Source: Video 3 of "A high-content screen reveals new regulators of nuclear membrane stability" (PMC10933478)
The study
The authors build a fluorescent reporter meant to record loss of nuclear compartmentalization in fixed cells, and compare it with the usual live-cell reporter before using it in an siRNA screen.

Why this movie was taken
It is part of the live-cell test of how well the two reporters agree in individual cells. The cells are U2OS RuptR, a human cancer line stably expressing an shRNA against LMNB1 (lamin B1); any siRNA given to this cell is not stated. Left panel, grey: RFP-Cyto, a large RFP-luciferase fusion (118 kD) with no nuclear import or export signal, designed to be cytoplasmic while the nucleus is intact. Middle panel, grey: GFP-Nuc, GFP with a nuclear localization signal, which reports whether the nucleus holds its contents. Right panel: merge, RFP-Cyto magenta and GFP-Nuc cyan. Single confocal slices, 3 min apart; printed clock hh:mm, from 00:24 to 00:36. Scale bar 10 µm.

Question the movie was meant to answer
Where is each reporter in this cell over time, does either distribution change, and do the two reporters agree?

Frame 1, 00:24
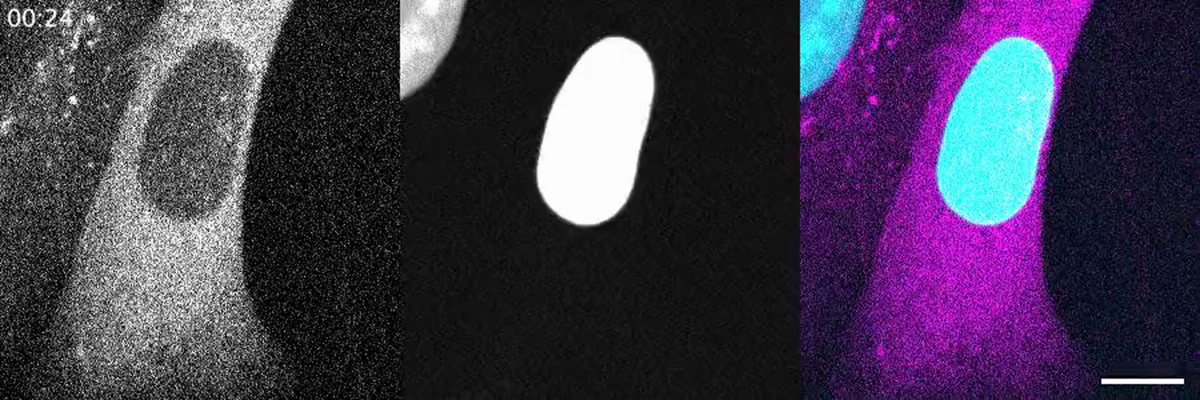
The nuclear envelope is keeping two protein pools apart in this interphase U2OS cell. Its double membrane blocks free mixing, and nuclear pores let small proteins diffuse but largely exclude something as large as 118 kD RFP-Cyto, which has no import signal. GFP-Nuc is small enough to leak through pores, so importins must keep returning it to the nucleus; its retention reports both a sealed membrane and working import. The lamina supports that membrane, and depleting lamin B1 is known to leave weak, lamina-poor areas where it can tear. A tear should let GFP-Nuc out and RFP-Cyto in, and the experiment asks whether both reporters register it in the same cell.

For now the central nucleus looks compartmentalized: GFP-Nuc fills a smooth oval with almost none in the cytoplasm, while RFP-Cyto fills the cytoplasm and is about half as bright in the nucleus. The nuclear RFP is still above the cell-free background, from out-of-focus cytoplasm or a little protein already inside. One RFP speck near one side of the nucleus stands clear of the noise; fainter ones beside it do not. A compact speck is more like a punctum or a fold holding cytoplasm than entry of soluble protein. GFP-Nuc looks saturated, so a small loss could go unseen. The neighbour expresses less of both reporters; its RFP puncta are probably lysosomes or aggregates.

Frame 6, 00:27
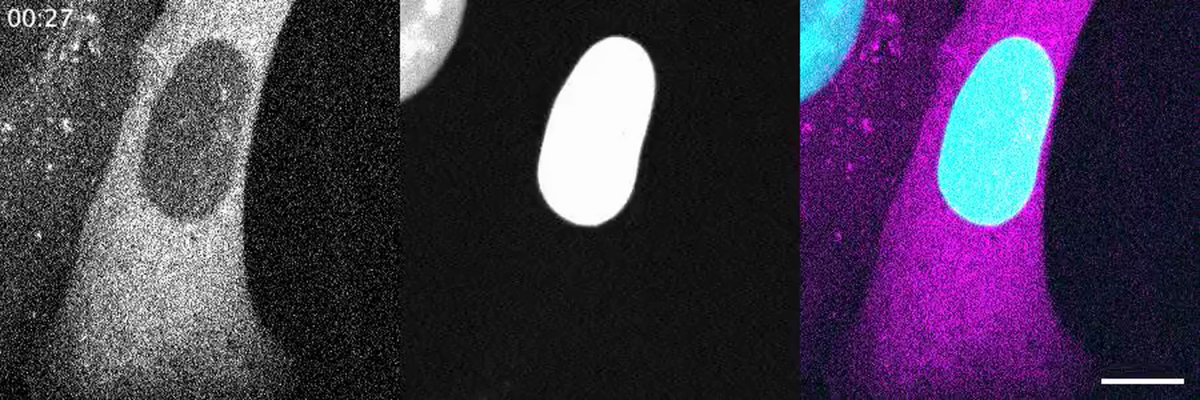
The nuclear barrier is still holding, and neither reporter has visibly redistributed over these three minutes. GFP-Nuc still fills the nucleus with no rise in the surrounding cytoplasm, and RFP-Cyto is still about half as bright inside, so the two reporters agree that this nucleus is compartmentalized. Because a large tear would normally let soluble GFP spread through the cytoplasm within minutes, one is unlikely to have opened, although saturation of the nuclear signal could still hide a small leak.

The main RFP speck along one side of the nucleus recurs in nearly the same place and has not spread. It does not look like entry, since free RFP-Cyto should spread through the nucleus in seconds to minutes. A fold of the envelope holding cytoplasm, or a punctum just above or below the nucleus, would explain it better. The neighbour's RFP puncta have shifted, as mobile vesicles would.

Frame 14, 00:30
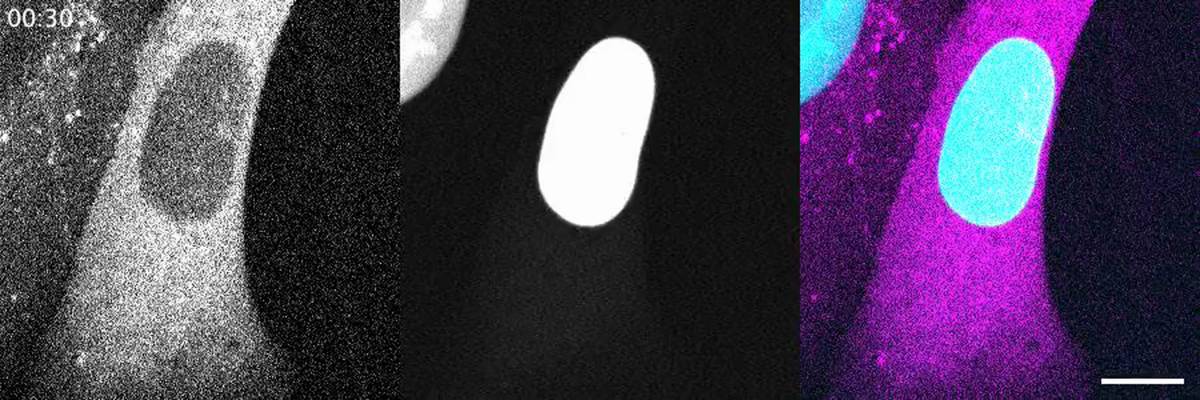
The nucleus has lost compartmentalization, most likely through a small tear: GFP-Nuc now forms a faint haze in the cytoplasm that was absent three minutes ago. The escape is lopsided. GFP-Nuc fills the broad cytoplasm beyond the lower end of the nucleus and part of its flanks, but barely reaches the narrower cytoplasm at the opposite pole; relative to the RFP-Cyto there, which shows how much cytoplasm is present, it is about ten times stronger on the broad side. A local opening facing that side would do this, whereas a general failure of import should release GFP all around the nucleus. The opening itself is not seen, and within the broad side the GFP has already spread evenly, so no plume marks it. The nucleus still looks full because its signal is saturated and the loss is small.

RFP-Cyto shows only a slight response. Nuclear RFP rises from about 0.50 to 0.56 of the cytoplasmic level. Most of this cannot be read as entry, because the whole RFP image brightens and equally dim regions outside the nucleus gain nearly as much, but an excess of roughly 5% remains, spread through the nucleus rather than confined to the specks. That would fit a little entry through a small or brief opening. By eye the nucleus is still clearly darker than the cytoplasm, so GFP-Nuc reports the event plainly and RFP-Cyto hardly at all.

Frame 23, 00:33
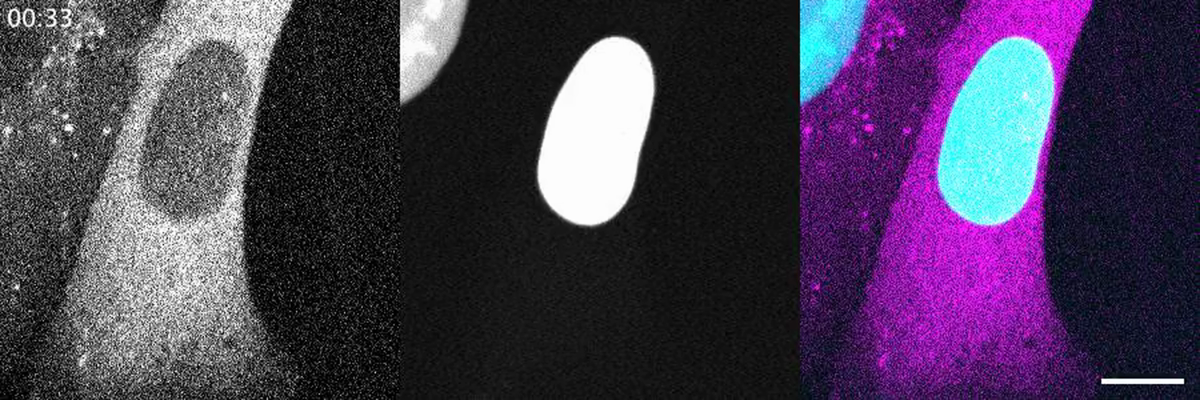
The nucleus is regaining its contents. The cytoplasmic GFP-Nuc haze has fallen to about a third of its level three minutes earlier and still lies mainly in the broad cytoplasm beyond the lower end of the nucleus. The simplest reading is that the opening has closed or nearly closed and that importins, still working, are pulling the escaped GFP back; neither repair nor import is seen directly, and the saturated nuclear signal cannot show refilling. In other cells, BAF recruits membrane and ESCRT-III repair machinery to ruptures (PMC8909658), but nothing here labels them. Continued slow leakage on that side could also contribute to what is left.

RFP-Cyto stays slightly raised in the nucleus, at about 0.56 of the cytoplasmic level, and has not fallen with the GFP haze. Part of that level reflects a brighter RFP image overall, but the small nuclear excess persists, as expected if a little of this large protein entered and cannot easily leave through pores. The nucleus remains clearly darker than the cytoplasm, so RFP-Cyto on its own would still be read as showing an intact nucleus. The specks along the side have not spread.

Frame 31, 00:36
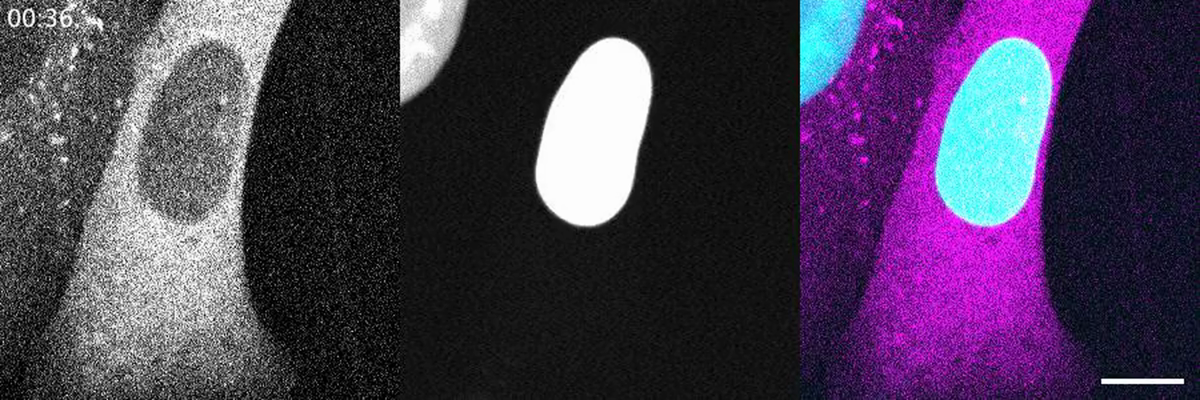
The nucleus has nearly restored its compartments after a brief leak. GFP-Nuc fills it with a sharp edge, and the cytoplasmic haze is down to roughly a tenth of its peak, close to the level before the leak, so importins have retrieved most of what escaped and the opening has probably closed. A haze that appears within one three-minute interval, lies mainly on one side of the nucleus, and then decays in steps over the next six minutes fits a short rupture better than a detection fluctuation; the neighbour's cytoplasm shows no such pulse.

RFP-Cyto remains lower inside than in the surrounding cytoplasm, but still at about 0.55 of it, compared with about 0.49 before the leak. The small excess over equally dim regions outside the nucleus has lasted six minutes, so a little RFP-Cyto probably entered and is trapped; overall brightening of the RFP image makes the amount uncertain. The main RFP speck has shifted slightly together with the nucleus and has not spread, so a fold or a punctum at the nuclear surface still fits better than influx. The nucleus has moved by about a quarter of a micron without forming a bleb. GFP saturation hides how much was lost from the nucleus.

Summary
The nuclear envelope keeps two protein pools apart in this lamin B1-depleted cell. Pores largely exclude the 118 kD RFP-Cyto, while importins return any GFP-Nuc that leaks out. At 00:24 and 00:27 GFP-Nuc filled the nucleus and RFP-Cyto was about half as bright inside as outside. At 00:30 a faint GFP-Nuc haze filled the broad cytoplasm beyond the lower end of the nucleus; about a third of it was left at 00:33 and roughly a tenth at 00:36. Nuclear RFP-Cyto rose slightly at 00:30, from about 0.49 to 0.56 of the cytoplasmic level, and stayed there.

The pulse is best explained by a small, quickly closed rupture. The haze was about ten times stronger, relative to RFP-Cyto, on one side of the nucleus than at the opposite pole, which points to a local exit rather than a general dip in import. The neighbour's nucleus brightened by about 5% at 00:30 but stayed bright at 00:36, and its cytoplasm gained no haze, so a detection fluctuation does not explain it. The opening, its repair and re-import were not seen directly. The authors' legend also calls this a single-frame rupture.

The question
GFP-Nuc is nuclear throughout but appears in the cytoplasm at 00:30 and declines over the next six minutes. RFP-Cyto is cytoplasmic and clearly lower in the nucleus in every frame, with only a slight, lasting nuclear rise. Much of that rise is shared by equally dim regions outside the nucleus because the whole RFP image brightens; an excess of roughly 5% remains, so its size is uncertain. The two reporters therefore agree in direction but not in practice: GFP-Nuc registers the leak and RFP-Cyto would be scored as intact. The legend says the same, naming this cell a false negative whose slight RFP rise missed the scoring threshold. GFP saturation hides nuclear loss, and one cell cannot give an agreement rate.

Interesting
First, leak size does not follow from the GFP haze alone. In Supplementary Video 5, another single-frame rupture in this line gave a GFP haze of similar displayed strength and decay, yet nuclear RFP-Cyto rose from about 0.6 to 1.0 of the cytoplasmic level in one interval and was still about 0.94 half an hour later. Here it barely rose. The opening may have been smaller or briefer, passing GFP far better than a 118 kD protein. This is fairly likely but untested, since displays and expression differ. Faster, unsaturated imaging with a BAF or cGAS rupture marker and inert cargos of several sizes would test it.

Second, the escaped GFP stayed on one side of the nucleus, even three minutes later. The nucleus nearly fills the cell's width, so it may both obstruct the path and recapture GFP by import as it passes; this is a guess. The one-sidedness is well supported. A rupture-site marker would show whether the opening faced that side.

Third, an RFP-Cyto speck recurs along one side of the nucleus, moves with it and does not spread. It could be cytoplasm in an envelope fold, a punctum above or below the nucleus, or an aggregate inside. That it is real is fairly certain; its location is not. Z-stacks with an envelope marker would show it. GFP-Nuc is also patchy in the neighbour's nucleus in every frame; the brighter patches could be nucleoli, which a nucleolar marker would test.

